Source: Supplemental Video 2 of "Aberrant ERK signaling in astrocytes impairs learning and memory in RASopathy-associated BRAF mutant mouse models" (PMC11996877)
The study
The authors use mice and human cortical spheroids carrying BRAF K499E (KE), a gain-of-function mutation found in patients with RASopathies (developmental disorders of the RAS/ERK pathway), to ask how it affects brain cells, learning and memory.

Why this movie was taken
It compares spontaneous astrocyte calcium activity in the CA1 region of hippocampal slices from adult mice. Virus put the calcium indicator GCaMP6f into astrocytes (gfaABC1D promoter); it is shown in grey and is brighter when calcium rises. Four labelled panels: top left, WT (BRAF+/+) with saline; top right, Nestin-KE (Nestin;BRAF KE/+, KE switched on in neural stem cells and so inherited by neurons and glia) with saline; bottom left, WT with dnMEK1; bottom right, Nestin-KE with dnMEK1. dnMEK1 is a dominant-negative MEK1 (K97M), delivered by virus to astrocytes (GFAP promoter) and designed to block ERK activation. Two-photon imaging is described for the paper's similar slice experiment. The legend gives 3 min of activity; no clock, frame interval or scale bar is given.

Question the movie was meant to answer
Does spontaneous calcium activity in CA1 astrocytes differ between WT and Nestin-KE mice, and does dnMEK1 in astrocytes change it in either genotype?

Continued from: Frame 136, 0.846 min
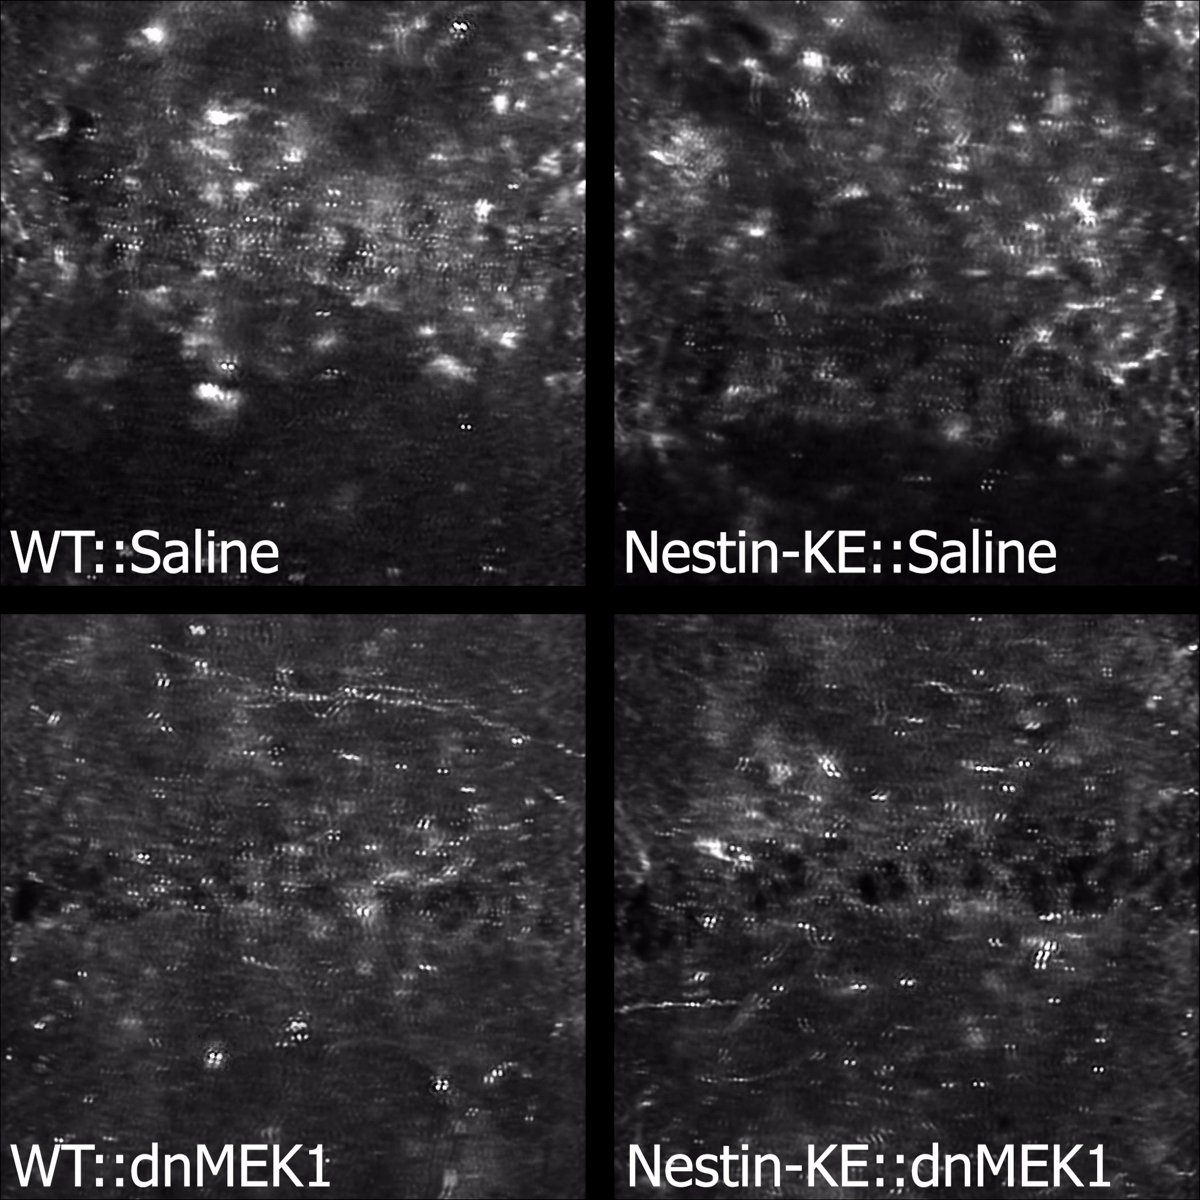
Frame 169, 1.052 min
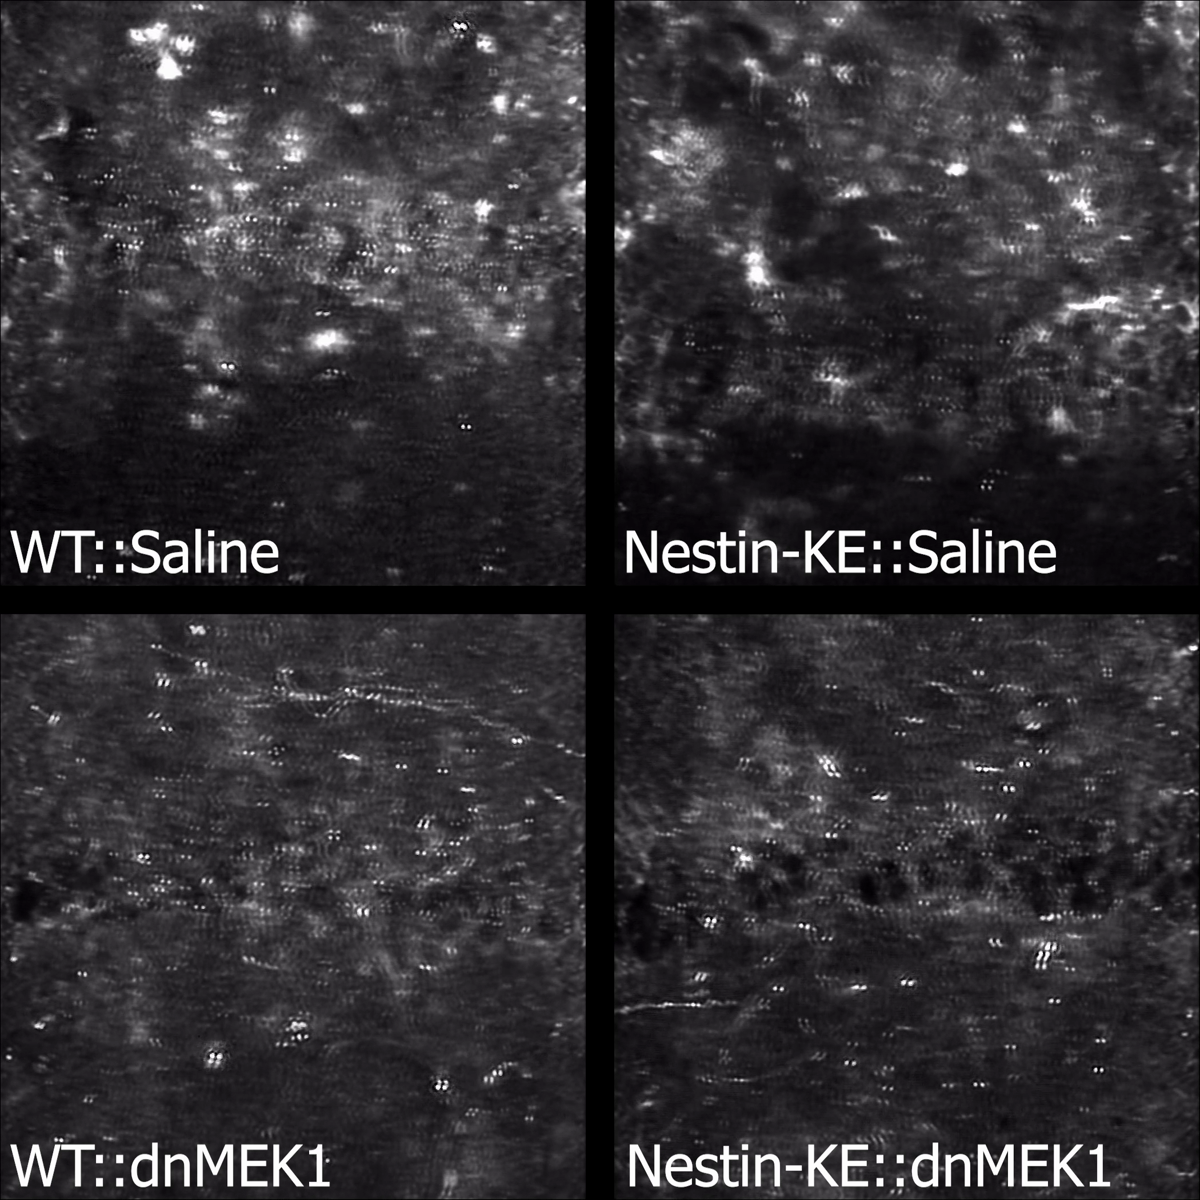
Calcium in a Nestin-KE saline astrocyte now shifts along one cell structure. At the edge of a dark area, GCaMP6f first reports a spot, then a chain of bright points along a curved process, and after about 6 s the signal is concentrated at the lower end while the upper part fades. This order fits store release spreading along a process or endfoot, though the dark area cannot be identified as a vessel. A star-shaped cell closer to the dim lower region fires and partly clears. In the right-edge territory, a lower branch dims as the upper process strengthens, continuing its shifting activity.

WT with saline generates a comparably strong event: a quiet site near the top grows into a lobed cluster as a separate border cell lights up, so large events are not unique to the mutant.

With dnMEK1, WT shows only faint changes, including a weak rise along curved processes below its pyramidal layer. The compact Nestin-KE event beside the pyramidal layer loses nearly half its rise within about 2 s and the rest over the next several seconds, a single clearing transient with no strong successor.

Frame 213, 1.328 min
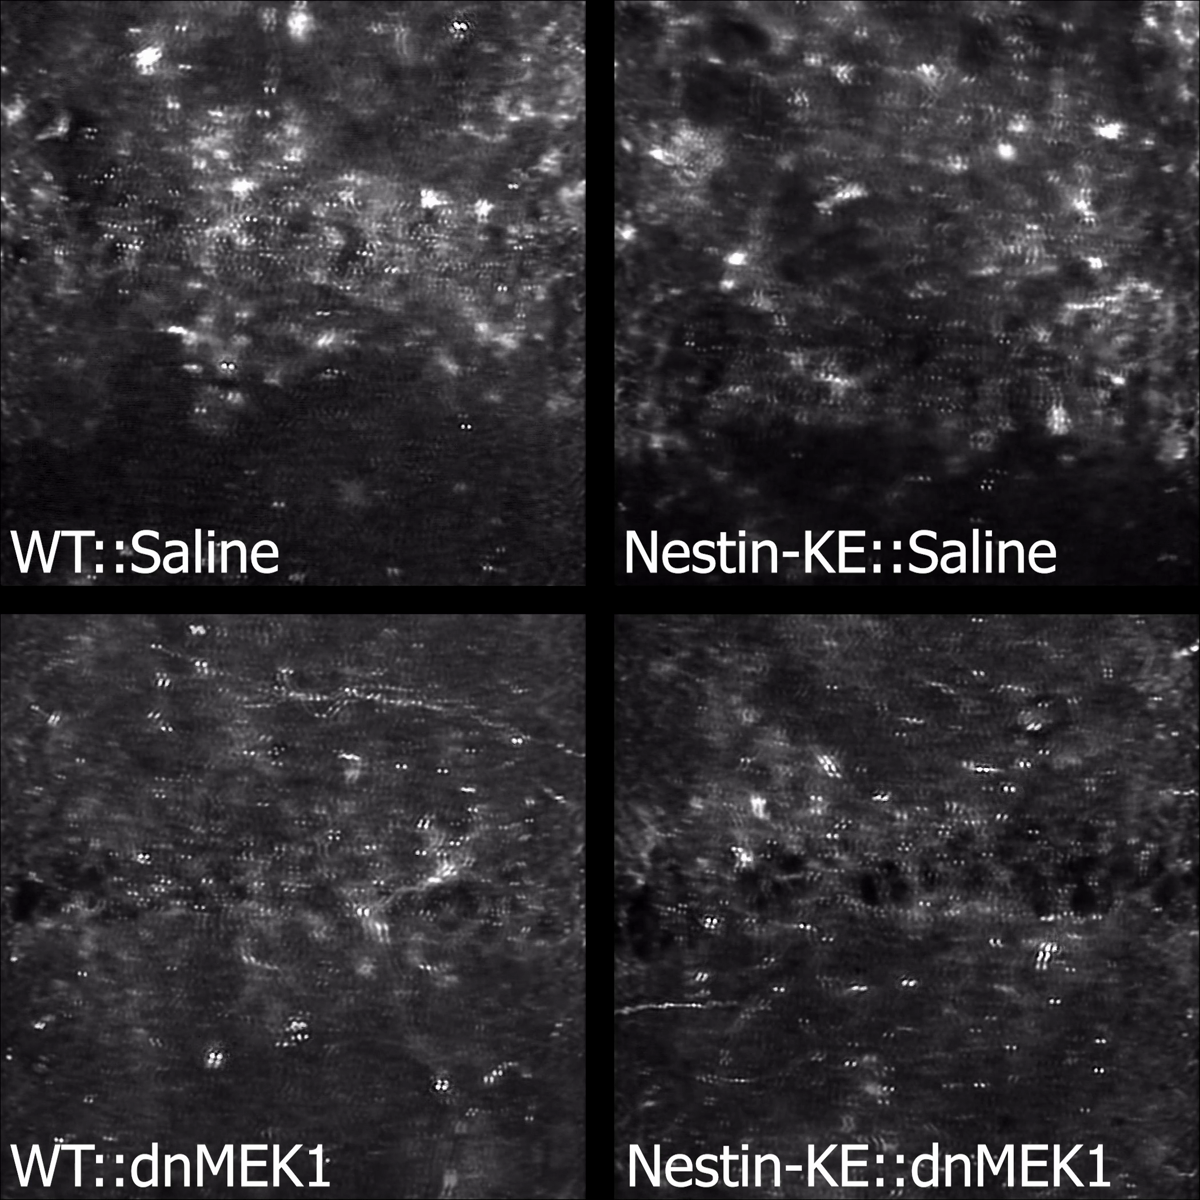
With dnMEK1 in astrocytes, calcium can still rise across a sizeable part of an arbor. In WT with dnMEK1, faint activity near the probable pyramidal layer builds until GCaMP6f reports two bright branched sites joined by a thin process, an event similar in strength to the arbor-like patch seen earlier in this slice. The link suggests store release spreading within one astrocyte, though two touching cells could look the same. Nestin-KE with dnMEK1 adds one compact rise just above its pyramidal layer and otherwise stays quiet.

In Nestin-KE with saline, the spot at the dark area fades as another just beside it switches on and stays up for at least 8 s, probably a neighbouring branch releasing in turn. The right-edge upper process finally dims into diffuse branches after a brief spot below it, while new compact sites fire nearby.

WT with saline clears its lobed cluster gradually over the interval to a single remnant as fresh sites light up centrally. Both saline slices therefore keep replacing spent events, with more sites active than in the dnMEK1 slices.

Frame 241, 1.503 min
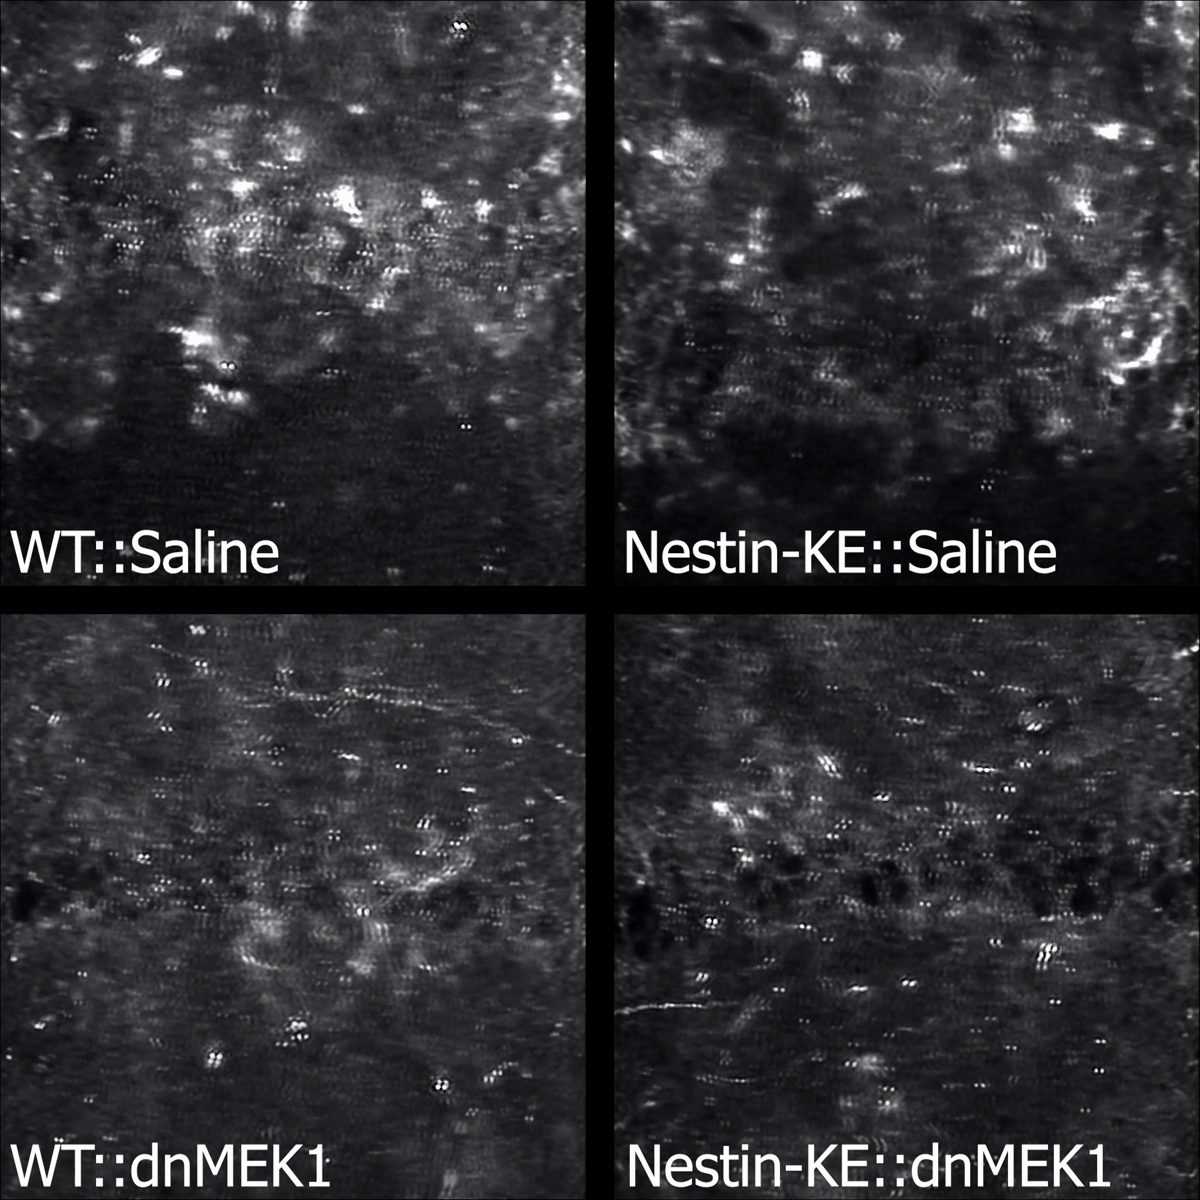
Calcium release in the Nestin-KE saline right-edge territory starts another round. Its diffuse branches sink to a low level, then GCaMP6f rises over about 4 s along processes curving around a dark centre and ends strongest in the lower arc. Repeated activity at one site after a quiet spell fits store emptying, refilling and renewed release, though recurring synaptic drive is possible. Nearby, a compact site clears while two cells farther up are bright.

WT with saline is equally busy. A central cell rises quickly and stays up for about 8 s, while a spot above the dim border lasts about 4 s. As that spot fades, the border patch beneath it builds steadily, perhaps recruited by it.

In WT with dnMEK1, the branched site fades slowly as hazy arbors below the pyramidal layer rise, suggesting adjacent territories take over. In Nestin-KE with dnMEK1, calcium shifts between neighbouring lobes just above the pyramidal layer: one fades over about 5 s as the lobes beside it light up and stay high to the end, while two other sites rise well below the layer. The order fits relay between branches or touching cells, and this slice is less quiet than before.

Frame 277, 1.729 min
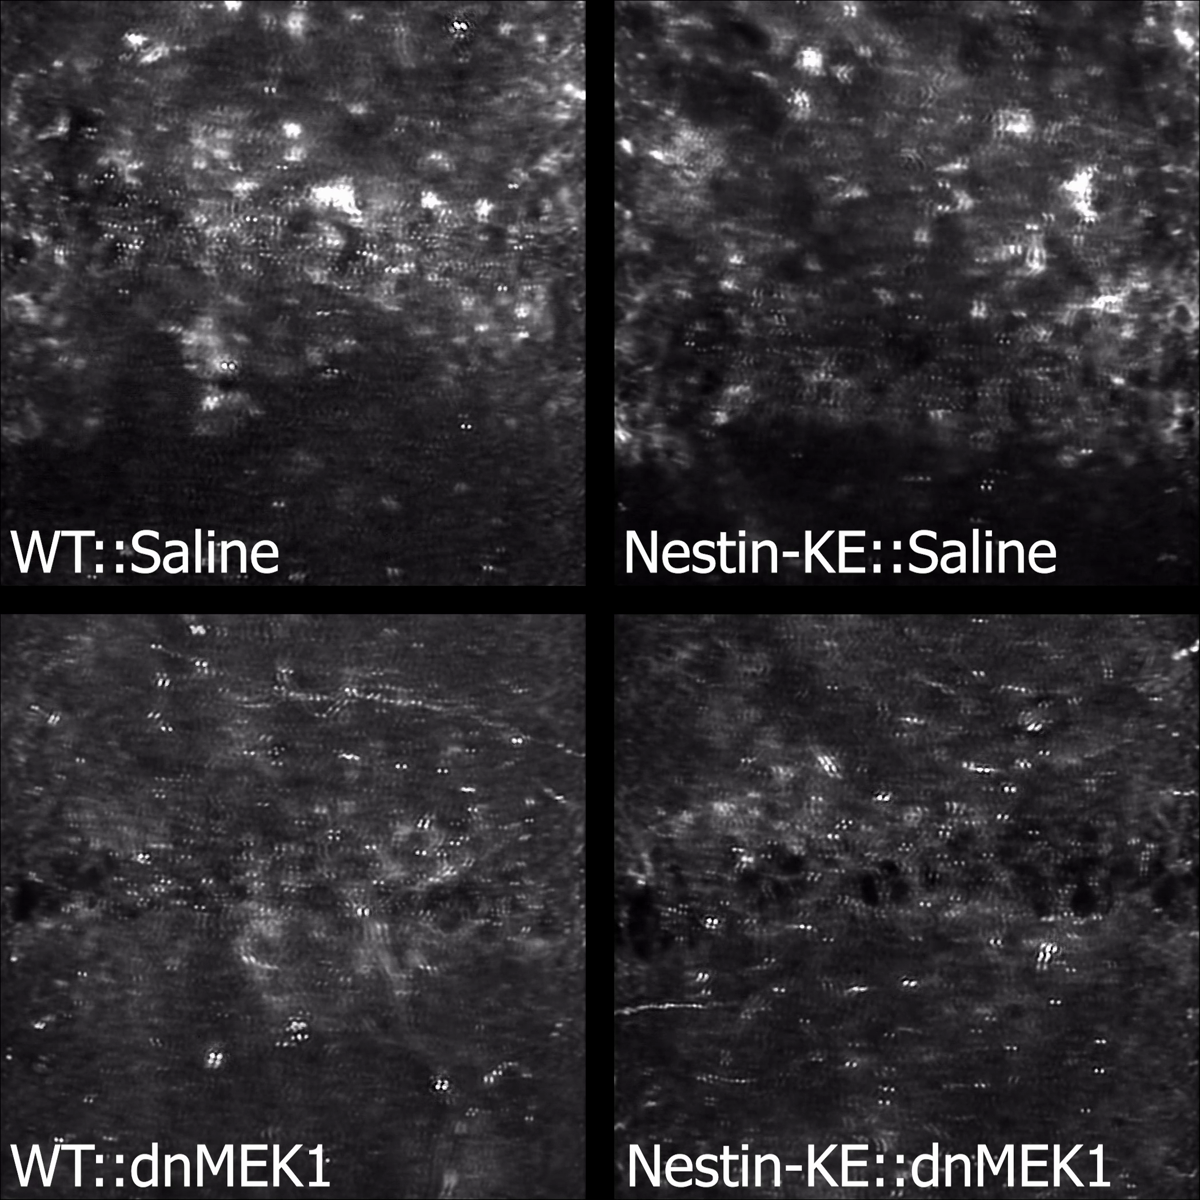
Calcium in the Nestin-KE saline right-edge territory now clears unevenly. The lower arc peaks about 2 s in, along with a spot inside the ring, so the centre I called dark contains some GCaMP6f-labelled astrocyte structure. The arc then collapses over about 4 s and the spot fades more slowly, while the upper process stays bright. Separate subregions therefore probably have their own release and pumping, within one arbor or in touching cells. As the arc falls, the cell above grows into a lobed, lasting signal; it had begun rising before the collapse, so simple hand-off is doubtful.

WT with saline sustains a comparable event: its central cell broadens and stays high for the whole 13 s, while the border patch fades gradually.

In WT with dnMEK1, the branched site near the pyramidal layer dims, leaving hazy arbors below it. Nestin-KE with dnMEK1 holds its lobed cluster high, with a second, slightly stronger peak about 6 s in, before it fades to haze by the end. Long release or slow clearance is therefore possible with dnMEK1, but replacement of spent events still looks sparser than in the saline slices.

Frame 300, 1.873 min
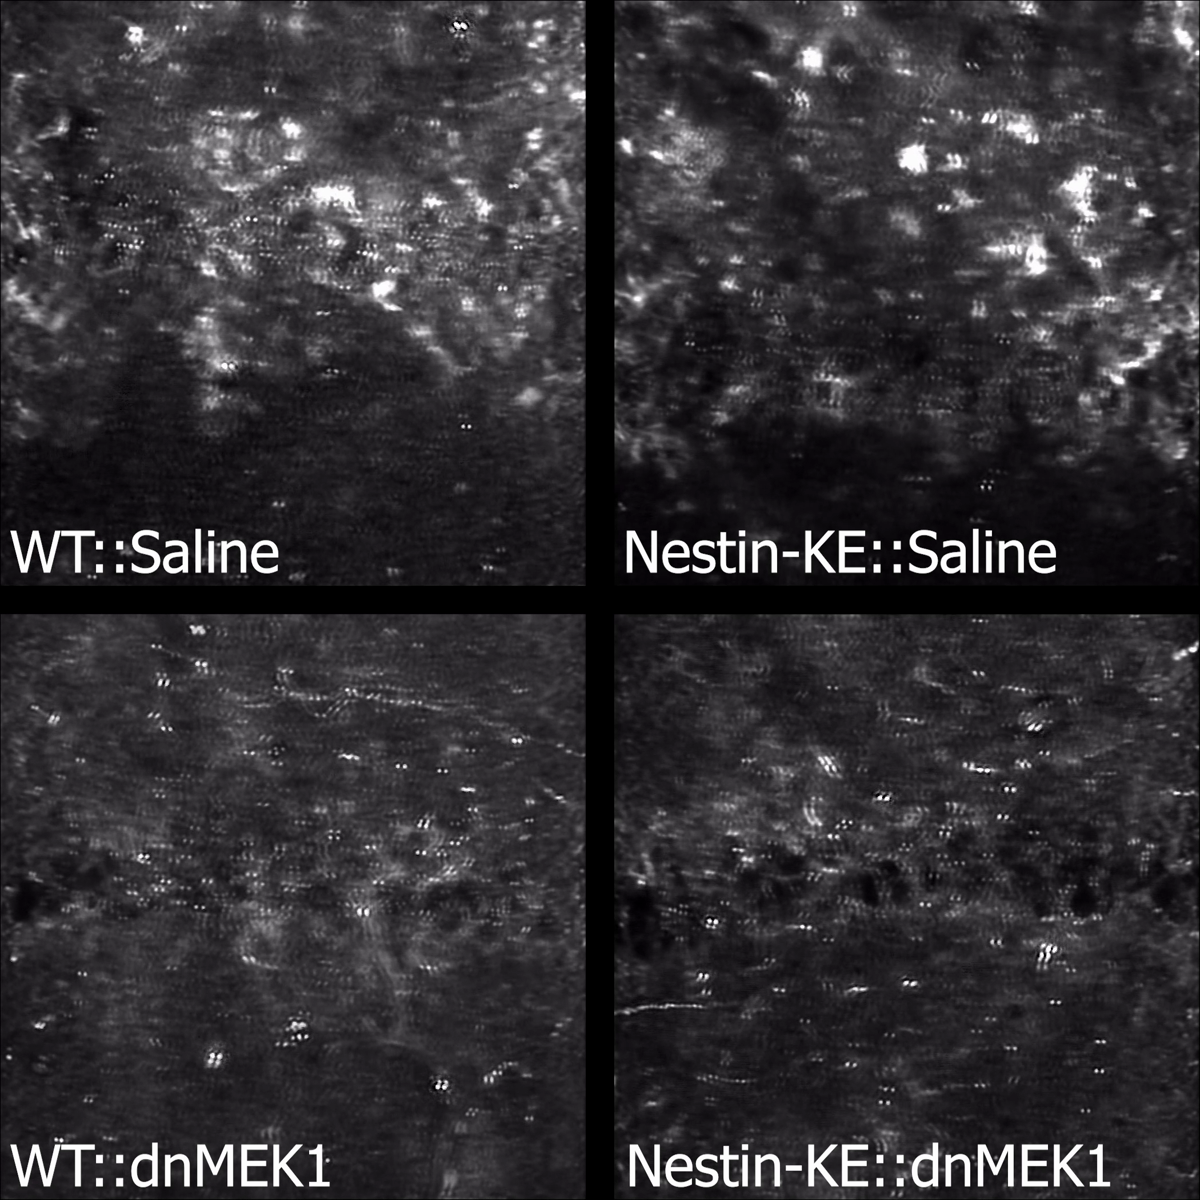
Several Nestin-KE saline astrocytes raise calcium almost together. Within about 1.5 s, a compact cell switches on in quiet tissue, the cell below the persistent lobed one brightens and gains a side process, and a spot lights up near the dim lower region. The compact cell then stays high. Shared transmitter input could time these separate sites, but chance is as plausible, and their spacing argues against one travelling wave. In the right-edge territory, a spot appears as the upper process fades. GCaMP6f then extends from it along a process over about 6 s while a faint ring emerges beneath, consistent with release recruiting neighbouring branches.

WT with saline also replaces events: its central cell shrinks and the lower border patch fades, while a border spot and a long adjoining process light up and a left-edge patch strengthens.

In WT with dnMEK1, the hazy arbors keep clearing without a strong successor. Nestin-KE with dnMEK1 adds one small rise just above its probable pyramidal layer, so local release persists there with little visible spread.

